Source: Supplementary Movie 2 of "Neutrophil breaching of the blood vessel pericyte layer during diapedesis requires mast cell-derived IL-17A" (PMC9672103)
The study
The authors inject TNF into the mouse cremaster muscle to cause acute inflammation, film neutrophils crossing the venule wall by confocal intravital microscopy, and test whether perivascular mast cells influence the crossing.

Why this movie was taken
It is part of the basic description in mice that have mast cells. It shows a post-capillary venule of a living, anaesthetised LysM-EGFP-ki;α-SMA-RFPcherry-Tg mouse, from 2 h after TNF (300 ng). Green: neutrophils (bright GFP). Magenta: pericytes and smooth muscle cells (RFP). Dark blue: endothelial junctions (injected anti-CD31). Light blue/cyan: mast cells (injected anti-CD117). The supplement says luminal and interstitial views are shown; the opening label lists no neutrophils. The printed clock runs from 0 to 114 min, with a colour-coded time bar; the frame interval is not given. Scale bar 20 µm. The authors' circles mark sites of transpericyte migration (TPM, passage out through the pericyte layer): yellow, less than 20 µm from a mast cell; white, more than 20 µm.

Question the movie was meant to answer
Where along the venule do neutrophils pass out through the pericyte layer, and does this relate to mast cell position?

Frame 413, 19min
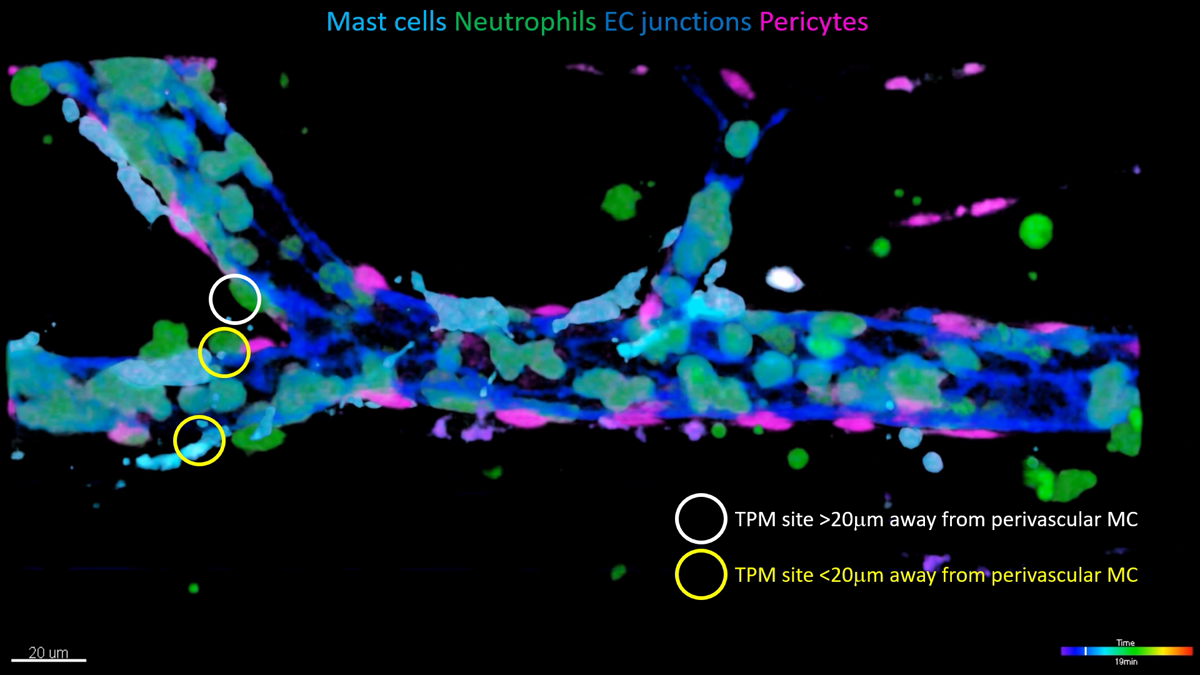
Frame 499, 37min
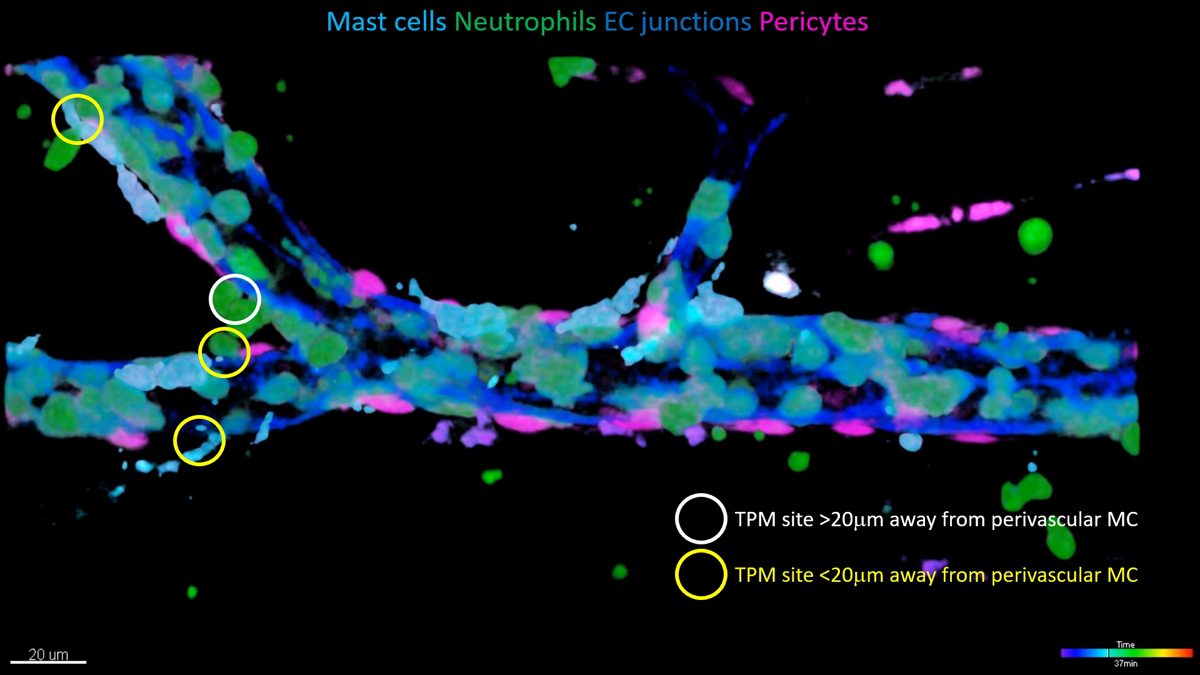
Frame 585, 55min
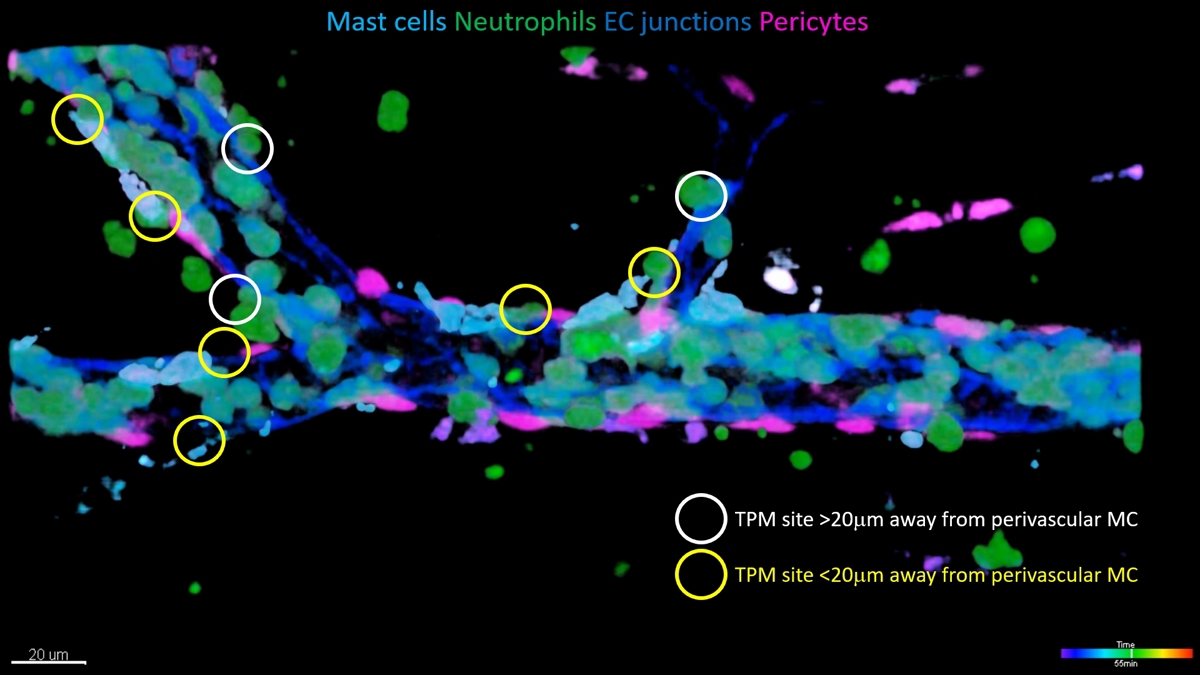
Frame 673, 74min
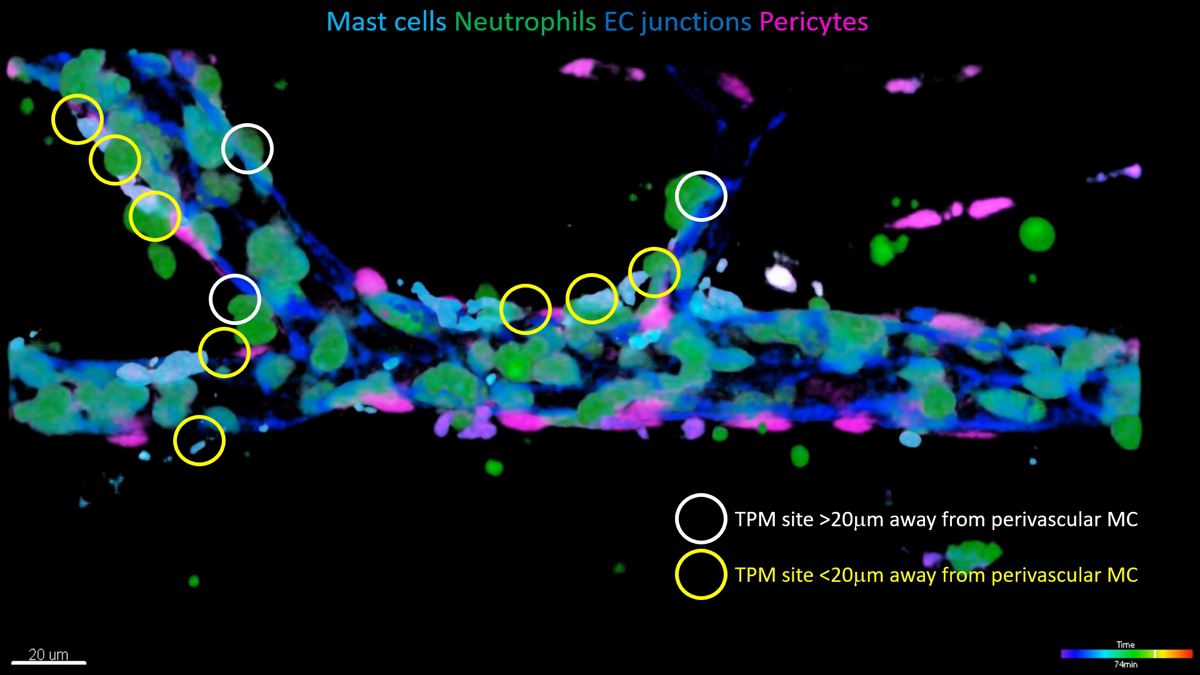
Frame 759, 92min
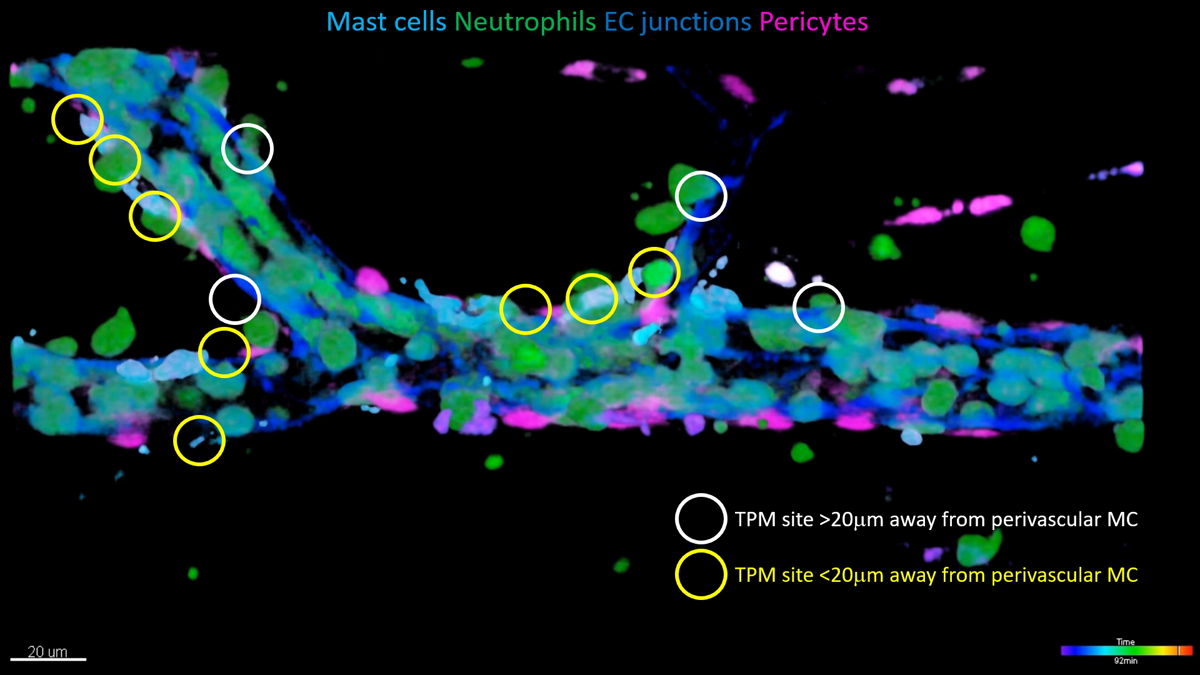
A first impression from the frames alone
Exit sites concentrate on the branches and branch-bearing wall, which confounds mast cell proximity with bifurcation geometry and pericyte layout. Seen: of thirteen marked sites, only two lie on the trunk wall opposite the branches (slender mast cell tip and the last site). The other eleven lie on branches, in the fork, or on the trunk's branch-bearing edge. The opposite edge carries many closely spaced RFP bodies. Most large CD117-positive cells also sit on the branch-bearing side and seem to fill stretches between RFP bodies. Established: shear, endothelial state and pericyte gaps can all affect exit. Inference: mast cells and neutrophils may share a preference for pericyte-poor, junction-associated wall, giving near-site runs without direct guidance.

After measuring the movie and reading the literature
Exit-site side bias is within chance
Eleven of thirteen marked places where neutrophils left this vessel lie on its branches or branch-bearing side, but that part is also about two thirds of the visible wall, so the excess is within chance, and thirteen clustered sites in one vessel cannot tell whether branching or nearby mast cells matter.

The question is whether neutrophils leave this venule near mast cells, or whether mast cells and exits only share a favoured stretch of wall near forks with few pericytes.

What could not be tested comes first: one vessel, 13 clustered sites, 2D distances from rendered frames, and no measure of flow or true pericyte gaps.

The first reader counted correctly: 2 of 13 marked exits lie on the trunk wall opposite the branches. But that wall is 36% of the visible outline, so about 4.7 are expected; two or fewer has P = 0.10, 0.23 when weighted by neutrophil load, and 0.32 to 0.51 when neighbouring sites are merged. On the trunk alone the sides do not differ (4 versus 2). Every marked site lies within 5 µm of the outline, so exits toward or away from the viewer are missing. Against this reading, 7 of 13 sites lie on branch edges, 32% of the outline (P about 0.08), so a branch preference remains possible.

The proposed causes find no support. Exits are not clearly closer to forks than random wall (39.5 versus 46.7 µm, p = 0.20). The opposite wall does carry more RFP (55% versus 32%), but exits do not significantly avoid RFP-covered wall (4 of 13, 5.2 expected), and the most-used edge is 52% covered. Both nulls have low power.

Mast cell nearness does only somewhat better. Mean distance is 7.6 versus 14.4 µm expected (p = 0.023; 0.03 to 0.05 after stratifying by fork, side or both). By count it is not significant: 9 of 13 within 10 µm, 5.8 expected, p = 0.067, and 0.12 by side and fork. Within segments or load-weighted, mean distance also fails (p = 0.08 to 0.17). The authors' 8 of 13 within 20 µm does not exceed the 59 to 66% of my outline that is this close in 2D, although their measure may be 3D.

Part of the reader's worry is sound. Mast cells lie closer to forks here and in the anti-IL-17A movie (about 65% versus 36%), and Fig. 1f has no wall-length normalisation. In the mast-cell-deficient movie 4 of 7 exits lie opposite the branch; with anti-IL-17A, 1 of 4, and 2 of 4 on a branch. Neither settles it.

The paper's stronger argument is elsewhere: without mast cells endothelial crossing is not significantly changed, while pericyte-layer exit falls from about 25 to 6 per 300 µm. Shared geometry alone would not give that (inference). Pericyte gaps and segmental hotspots were known (PMC3448630).

Verdict: right count, no bias shown beyond chance, and the confounding reading is unsupported rather than excluded.

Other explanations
1. Segment effect: branch edges favoured for flow, endothelial or adhesion reasons (about 20%). For: 7 of 13 sites on 32% of outline (P about 0.08); branch 1 outer 3.9 and branch 2 left 4.1 per 100 µm versus 0.6 opposite; 2 of 4 exits on a branch in movie 8; mast cell distance not significant within segments. Against: 0 of 7 exits on the branch in movie 6 (only about 1 expected, so weak); branch 1 outer and branch 2 left hold elongated mast cells, so the two are inseparable here. Flow not measured.

2. Shared niche: mast cells and exits both prefer fork-associated, pericyte-poor wall (first reader; about 10%). For: mast cells lie nearer forks in 2 of 2 measured fields (65% versus 36%, and 64% versus 36%); the opposite wall has more RFP. Against: exits show no significant preference for forks or for wall without RFP, and the most-used edge is 52% RFP-covered. A confounder must also predict exit. Low power.

3. Scoring and projection selection (about 15%; likely a contributor in any case): 13 of 13 sites lie on the outline, so front and back exits are unmarked, and hand marking may favour clear edges. Extravascular GFP near the wall is only mildly asymmetric (0.010 opposite versus 0.016 elsewhere), though lingering cells contaminate it.

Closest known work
Nearest, opened: PMC9672103 (source): same vessel, reports mast cell proximity and loss of function; no geometry analysis found.
PMC3448630 (opened): IL-1β cremaster; neutrophils exit through enlarged pericyte gaps aligned with low-expression basement membrane, in unexplained 'hot spots' along venules. Same: uneven exit and gaps. Differs: no mast cells; no fork or side analysis in passages read.
PMC10232366 (opened): talin-dependent mast cell positioning along arterioles, unchanged at venules; ear skin, no exit or fork analysis.
Not opened (abstract openings only): PMC8437435, endothelial protrusions as hotspots; PMC11473146, perivascular macrophages at retinal venules.
Searches for fork preference of exit, low-shear sites and mast cells at branch points gave no direct match. Left as new: only a two-field hint that mast cells lie nearer forks.

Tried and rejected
Threshold mast cell mask at frame 335: it caught neutrophils and put 84% of wall within 20 µm (12 of 13 sites, p = 0.37); replaced by a partly hand-edited mask of cells recognised in the neutrophil-free opening view. First 114-min binomial test: 9 of 13 within 10 µm, p = 0.022, and 11 of 13 within 20 µm, p = 0.047; not relied on, since it tests site centres against outline points and ignores clustering. Flipping the opening view onto the later one displaced mast cells by 10 to 20 px. Drift by phase correlation: uninformative, since the fixed circles lock it at zero. Extravascular GFP as an exit count: contaminated. Side counts, movie 2 versus 6 and versus 6+8: Fisher p = 0.12 and 0.18, so the movies do not differ significantly.

